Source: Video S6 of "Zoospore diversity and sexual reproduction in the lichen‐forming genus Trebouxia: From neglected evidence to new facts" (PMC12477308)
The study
The authors grow four Trebouxia species, unicellular green algae that are partners in lichens, as axenic cultures without the fungus. They follow the small, wall-less, swimming flagellate cells in real time to learn their behaviour, fate and role in the life cycle.

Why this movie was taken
It is part of the live observation of flagellate cells in T. angustilobata (strain SAG 2204). After about 3 weeks on solid medium, cells were suspended in liquid Bold's Basal Medium and a small drop was placed on a thin agar layer of that medium on a slide, with no coverslip. Single-panel colour light microscopy, unfixed; no stain or fluorescent marker is described for this imaging. The printed scale bar reads 200 pixel; its size in µm is not given. No clock is printed and the frame interval is not stated; many frames are duplicates.

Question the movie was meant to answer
How do the flagellate cells behave, and do they interact with one another?

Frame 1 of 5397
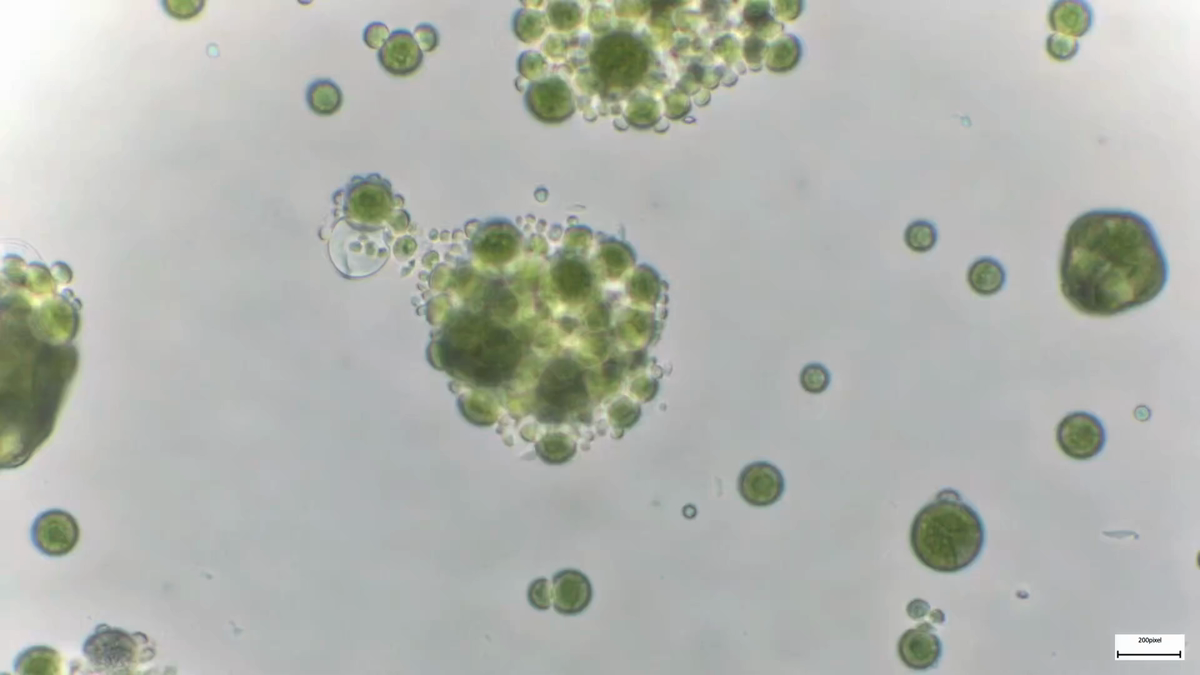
This is a culture of *Trebouxia*, a unicellular alga, growing without its fungal partner and caught at several life-cycle stages at once. Each round, walled vegetative cell is filled largely by one lobed chloroplast, whose chlorophyll provides most of the contrast here. In this genus, a mature cell typically divides its contents inside the mother wall and becomes a sporangium, releasing either walled, non-motile spores or naked, biflagellate swimmers. Those swimmers may settle and build a wall, acting as zoospores, or fuse in pairs, acting as gametes. Since shape alone cannot separate the two roles, the movie follows the behaviour of live swimmers.

Reproduction has already been under way: beside the central colony, a transparent, nearly empty wall, probably a spent sporangium, holds a few small cells. Large cells packed among far smaller ones suggest that many daughters stayed where they were released or settled. The big angular cell with a subdivided interior, off to one side, may be a sporangium still partitioning its contents.

Slender, pale bodies at the colony margin are candidate flagellates, but flagella are not resolved. One, in the liquid between the spent sporangium's cluster and the central colony, is a darker spindle with a notch across it, as if two parts lay end to end. It could be one swimmer with a lobed chloroplast or two gametes already joined, and a single frame cannot tell which.

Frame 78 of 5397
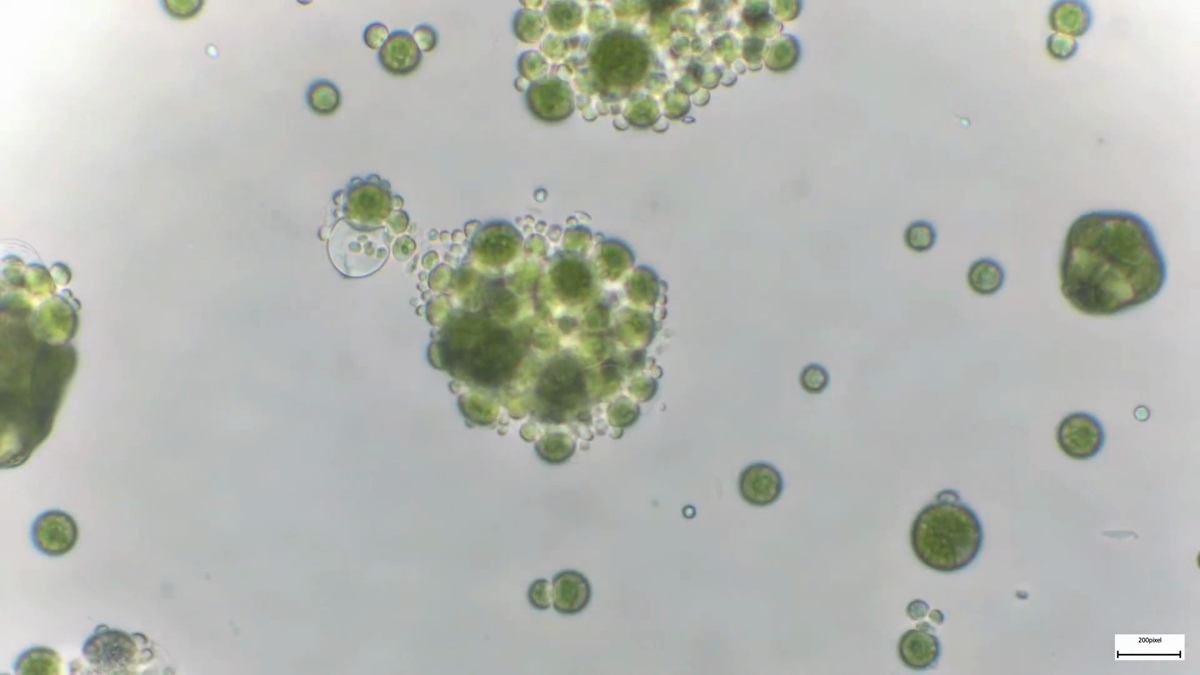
The small, pale cells at the colony margin are swimming: slender bodies along the upper, right and lower edges of the central colony move a short way and change tilt at nearly every step, while the round, walled cells beside them stay in place. A current would also carry the loose single cells, and these do not move, so self-propulsion is the likely cause. In flagellate green algae, two beating flagella drive such movement; here the flagella themselves are too fine to resolve.

The darker spindle beside the spent sporangium swings from oblique to upright without leaving its site. Its notch stays visible through most of the swing, so the two parts turn as one unit. That fits two cells already joined end to end, or one cell with its chloroplast in two lobes.

The few small cells inside the empty sporangium wall remain in place, so they are probably walled or non-motile daughters. The thin body in open liquid on the far side also stays put as it fades, making it a weaker swimmer candidate than I suggested. No new pair forms in this interval.

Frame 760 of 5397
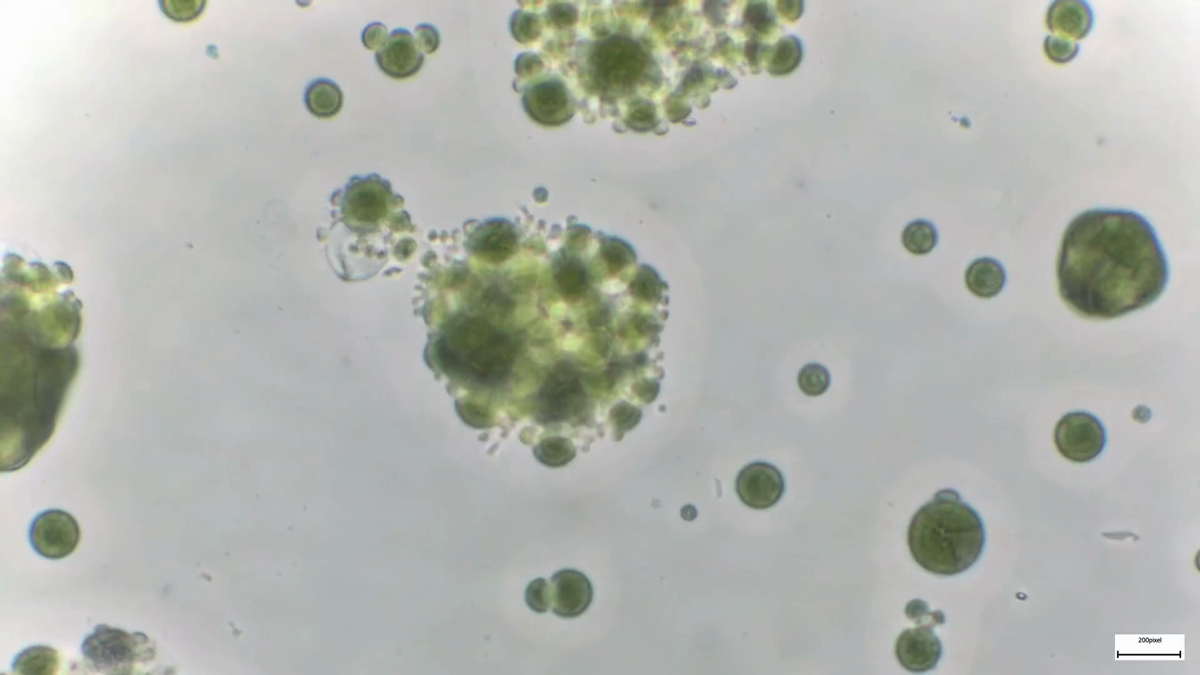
The flagellates keep swimming around the colony edges while the walled population stays put, so motility is confined to these small, pale, probably wall-less cells. Along the upper and lower-left margins of the central colony, slender bodies follow the curve of the surface in short steps, turn, and come back. None crosses the open liquid, so the swimmers either prefer the colony surface or are physically held there, for instance by a film of liquid too thin to swim in elsewhere.

The spindle beside the spent sporangium has been at its site since the start. It rocks and drifts back and forth over about its own length but keeps its elongated shape, roughly two and a half times longer than wide, and at times its two-part outline. It is therefore motile but staying local, with no sign yet of rounding up.

The thin bodies in open liquid, one on the far side and one beside a solitary walled cell, have not moved since the first frame and only brighten or fade as focus changes. They are probably not swimmers. The darker walled cells also reflect refocusing, not growth. No new pairing is seen.

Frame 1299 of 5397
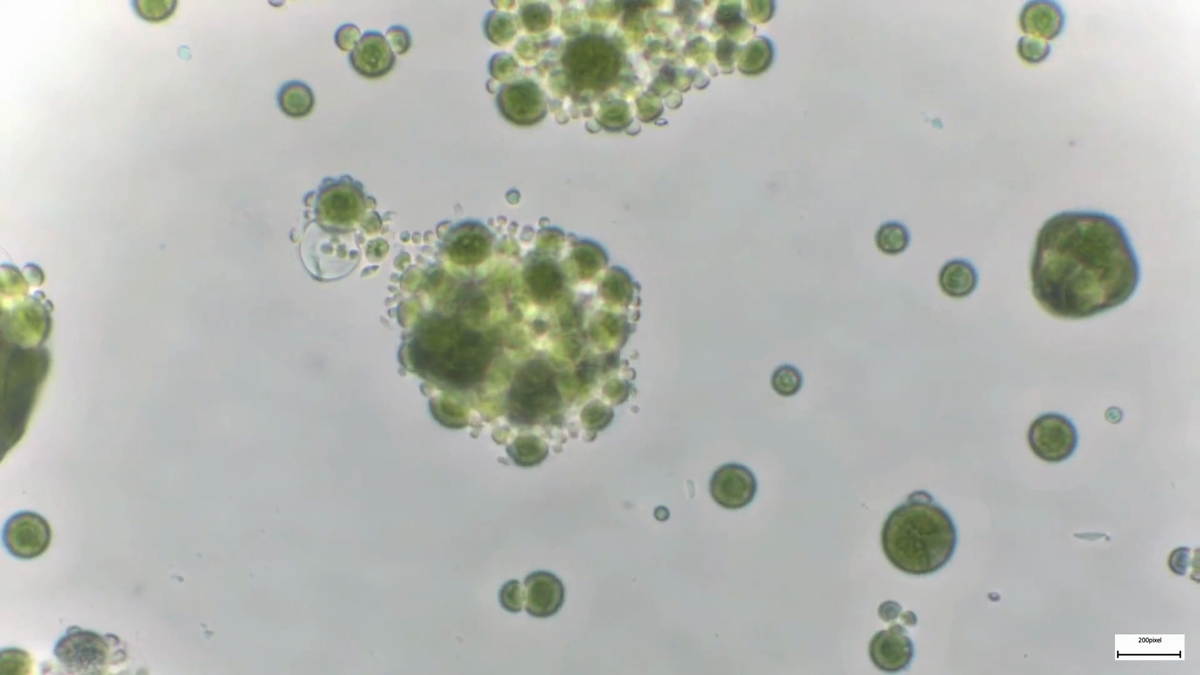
A second swimmer now takes up residence near the spent sporangium. It comes in along the gap from the central colony late in this interval, reaches the outer side of the walled cell above the sporangium and stays there, turning repeatedly and showing now a broad, now a thin, curved profile. A cell that keeps turning while held at one surface is probably still beating its flagella, so this is a swimmer pausing against a wall, not one that has settled. A flattened or strongly curved body would explain why swimmers nearly vanish when edge-on.

Other slender bodies keep moving along the upper and left margins of the central colony, while the walled cells keep their arrangement. The late sideways shift carries every cell equally, so it is the slide or stage moving, not migration.

The spindle beside the sporangium holds its place and changes tilt, perhaps pivoting on a light attachment. It is still elongated, with only a slight shortening that lies close to the scatter, so there is no clear rounding up.

The thin body beside the solitary walled cell and the small cells inside the empty wall remain fixed. No new pair forms.

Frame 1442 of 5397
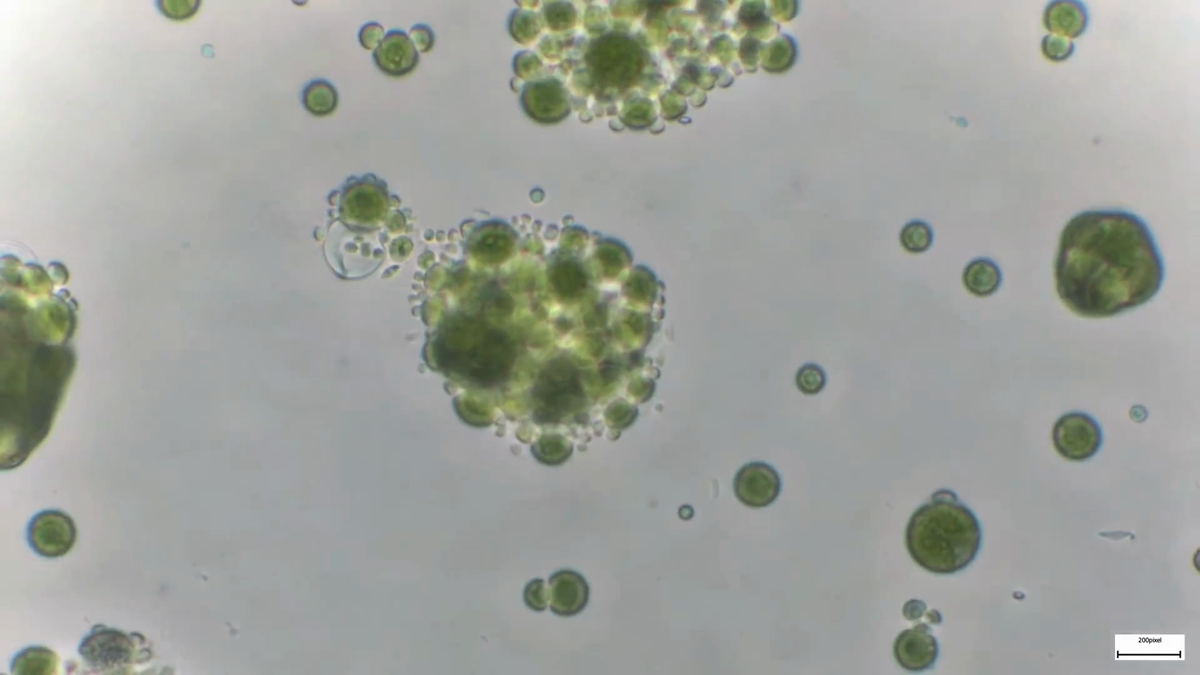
The flagellates keep up short, local movements at the colony surface, and none of them comes together with another. The swimmer on the outer side of the walled cell above the spent sporangium stays there throughout, turning on the spot between broad and curved profiles. Its walled neighbours do not move with it, so it is probably held or loosely attached while its flagella, not resolved here, keep beating. Thin, pale bodies also move along the upper-left shoulder and left flank of the central colony; the common sideways shift is again the stage.

The spindle beside the sporangium changes tilt again and ends near its earlier angle, without leaving its spot or rounding up. Its small neighbours do not rock with it, which favours active pivoting.

The shift brings more of the colony at the left border into view, including a transparent, apparently empty wall against its large, dark cell. This is probably a second spent sporangium, suggesting that daughters were released in more than one colony before or around the start of filming. No release is visible.

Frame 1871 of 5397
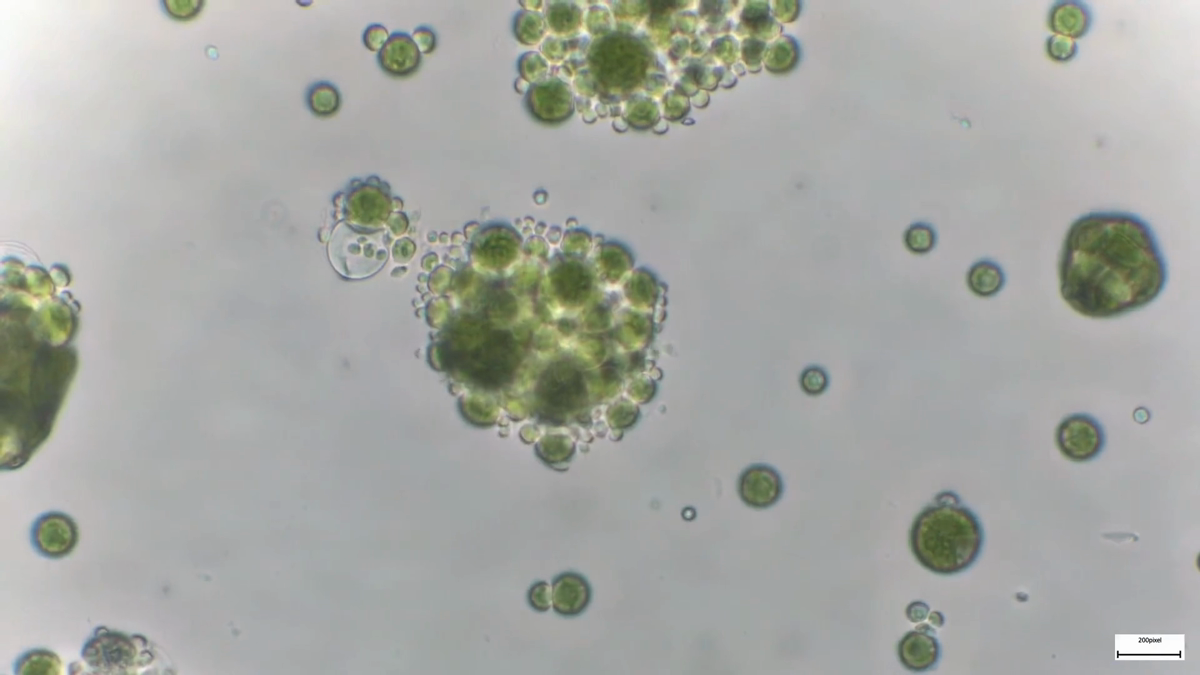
The spindle beside the spent sporangium is beginning to shorten. It swings between upright and flatter tilts several times while the small cells within the empty wall and the walled cell beside it keep their places. Its length drops by about a tenth over this interval, and it looks plumper in every tilt late on, so the change is not just a cell tipping toward the viewer. Shortening while still moving is what two joined gametes do as their bodies merge, but a single zoospore drawing itself in before settling would look much the same. Its two-part texture still shows at times.

The swimmer on the walled cell above the sporangium remains, turning and at one point pulling slightly out into the liquid before returning. Others swim along the colony's lower edge, where two come very close around the middle of the interval and then part. Brief contact followed by separation is an encounter, not fusion.

The thin body beside the solitary walled cell is still at its old site, faint or clear according to focus. It did not swim off.

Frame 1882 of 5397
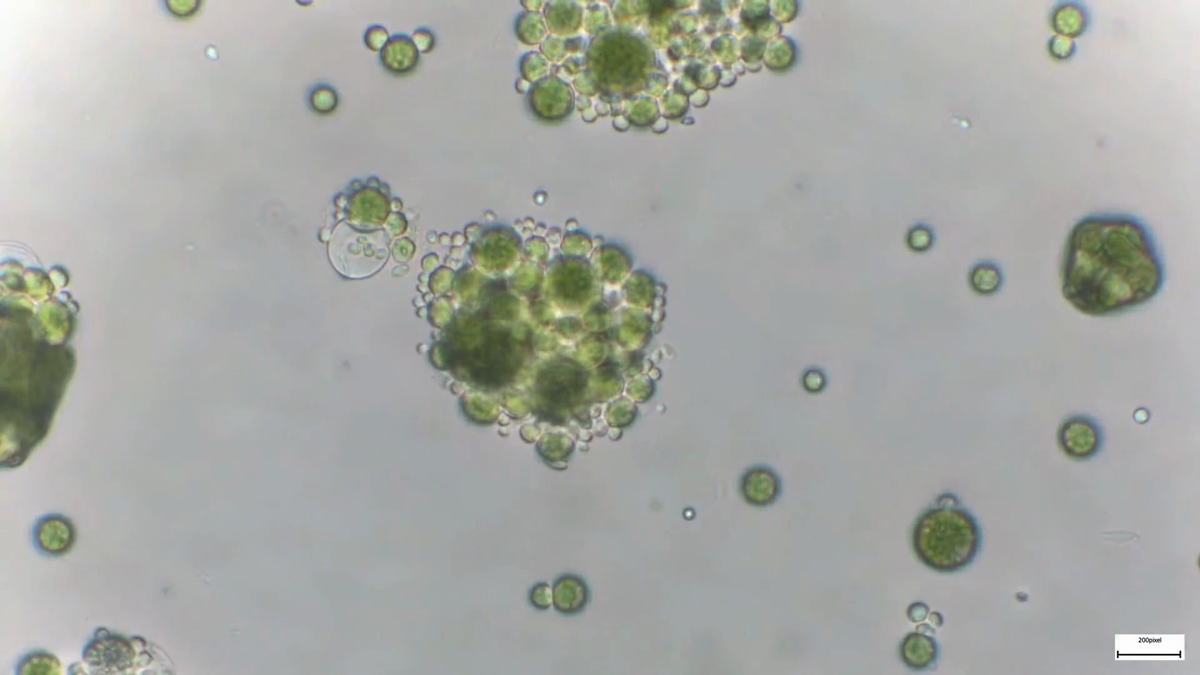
The algae did not visibly change their organisation over this short interval. The plane of focus moved, so the brighter interiors and crisper walls across the walled cells are optical, not changes in chlorophyll or growth.

The refocus makes some small cells near the upper-left shoulder and right flank of the central colony clearer, so part of the population sits above or below the main focal plane. It also changes how the swimmers look, and within so few frames their small shifts cannot be separated cleanly from focus.

The shortening spindle beside the spent sporangium stays at its site, pale and slightly longer than wide in the new focal plane, and has not clearly rounded up. The swimmer beside the walled cell above it is still there. The daughters inside the empty wall also remain, now more distinct, consistent with retained non-motile cells. Nothing joins or separates, and no release is visible.

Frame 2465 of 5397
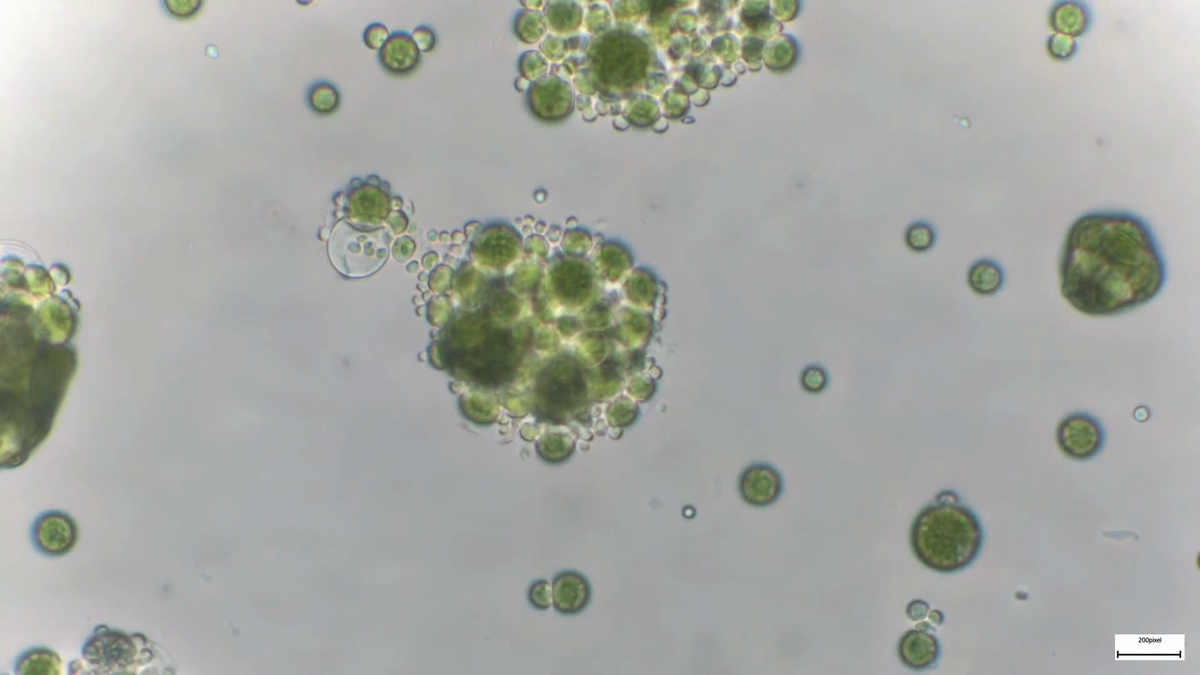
The spindle beside the spent sporangium rounds up, the clearest lasting change so far. It still pivots, but its length falls by about a sixth while it broadens, so it goes from twice as long as wide to little more than a sphere by the end. It stays compact through many changes of tilt, which rules out a slender cell simply seen end-on. As it rounds it moves from its open site into the gap beneath the neighbouring walled cell and stops wandering.

Two processes could give this. A zoospore that stops swimming rounds up before building a wall. Two gametes joined end to end also shorten into one round zygote, and this body looked two-part at the start. In a companion movie of the same strain captioned as posterior-end fusion, a body pointed at both ends rounds up in the same way. I favour a joined pair, but the joining itself happened before filming and neither flagella nor a wall can be resolved.

Elsewhere swimming continues. One flagellate stays around the walled cell above the sporangium for much of the interval, and others move along the colony's lower edge and right flank. The daughters inside the empty wall stay put.

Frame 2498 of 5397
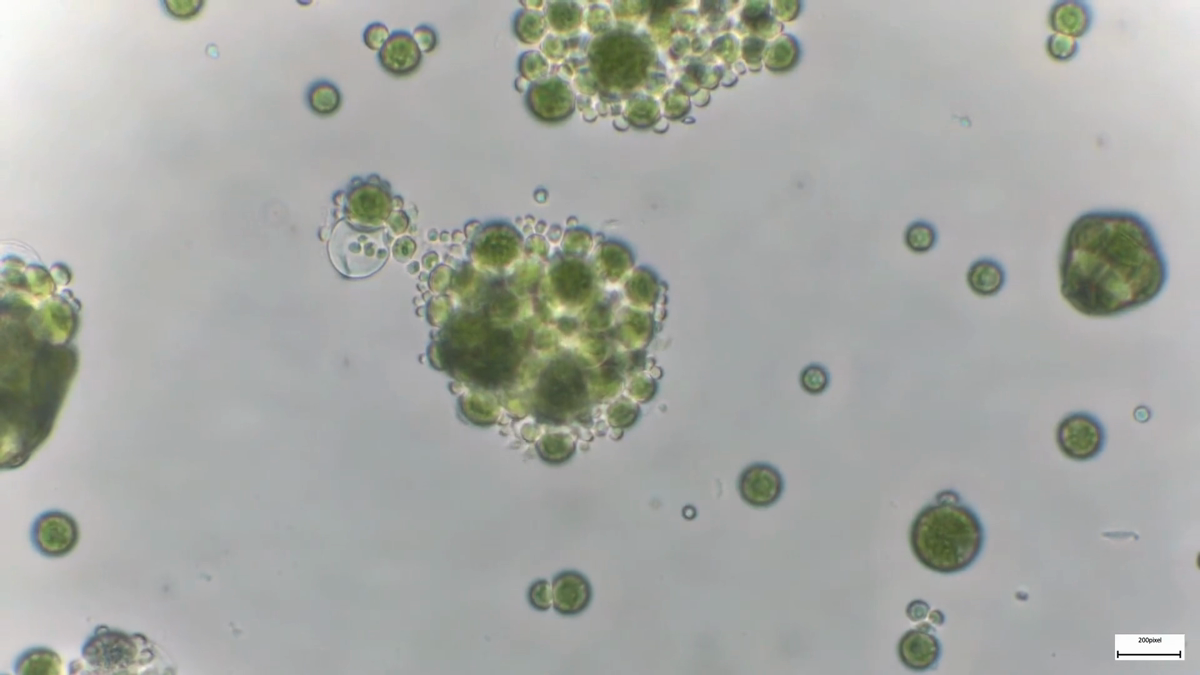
The algae mostly hold their arrangement over this short interval, with no new pairing or release. The newly rounded body beneath the walled cell at the spent sporangium stays compact at its site without resuming its swings. Its roundness survives a slight refocus, which supports a real change of shape. Whether it is a zygote or a single settled swimmer, this fits a cell that is no longer travelling. The daughters inside the empty wall also stay put.

The thin body beside the solitary walled cell becomes easier to see and the one on the far side sharpens, neither of them moving. Both have stood at these sites since the start, so this is refocusing and not a swimmer arriving.

Swimmers along the central colony's lower-left edge and right flank continue to shift a little, too briefly here to show direction.

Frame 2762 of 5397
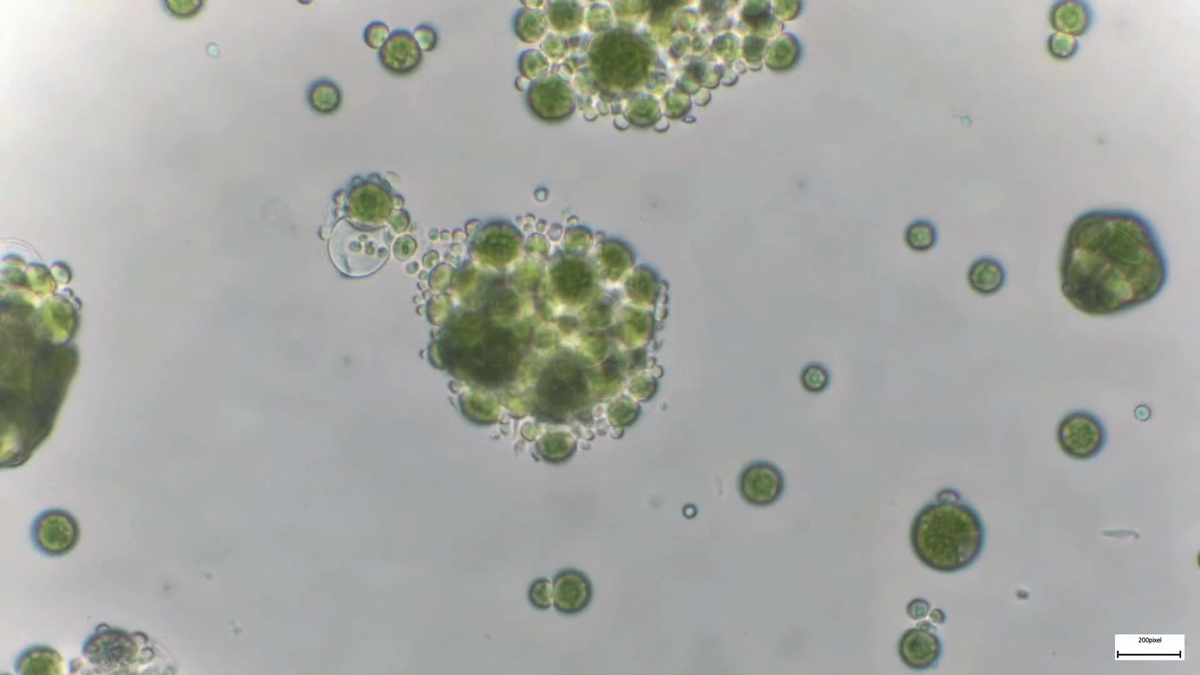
The rounded body beneath the walled cell beside the spent sporangium stays in place throughout, small and compact, so its rounding is lasting. It now sits in the gap between that walled cell and the central colony and shifts by only a small part of its width, where earlier it ranged over its own length. That is how a settled cell behaves, whether a young zygote or a zoospore. No new wall can be resolved.

The flagellates keep swimming along the colony surfaces without pairing. A slender body passes through the liquid just above the central colony, near the small free cell there, around the middle of the interval, and others move along the right flank and the lower edge. The walled cells hold their arrangement and focus changes little, so this is real movement.

A thin swimmer lies against the outer side of the walled cell above the spent sporangium through most of the interval, turning in place as one did earlier. The same site is used again and again, perhaps by the same cell. The daughters inside the empty wall and the thin bodies in open liquid have not moved.

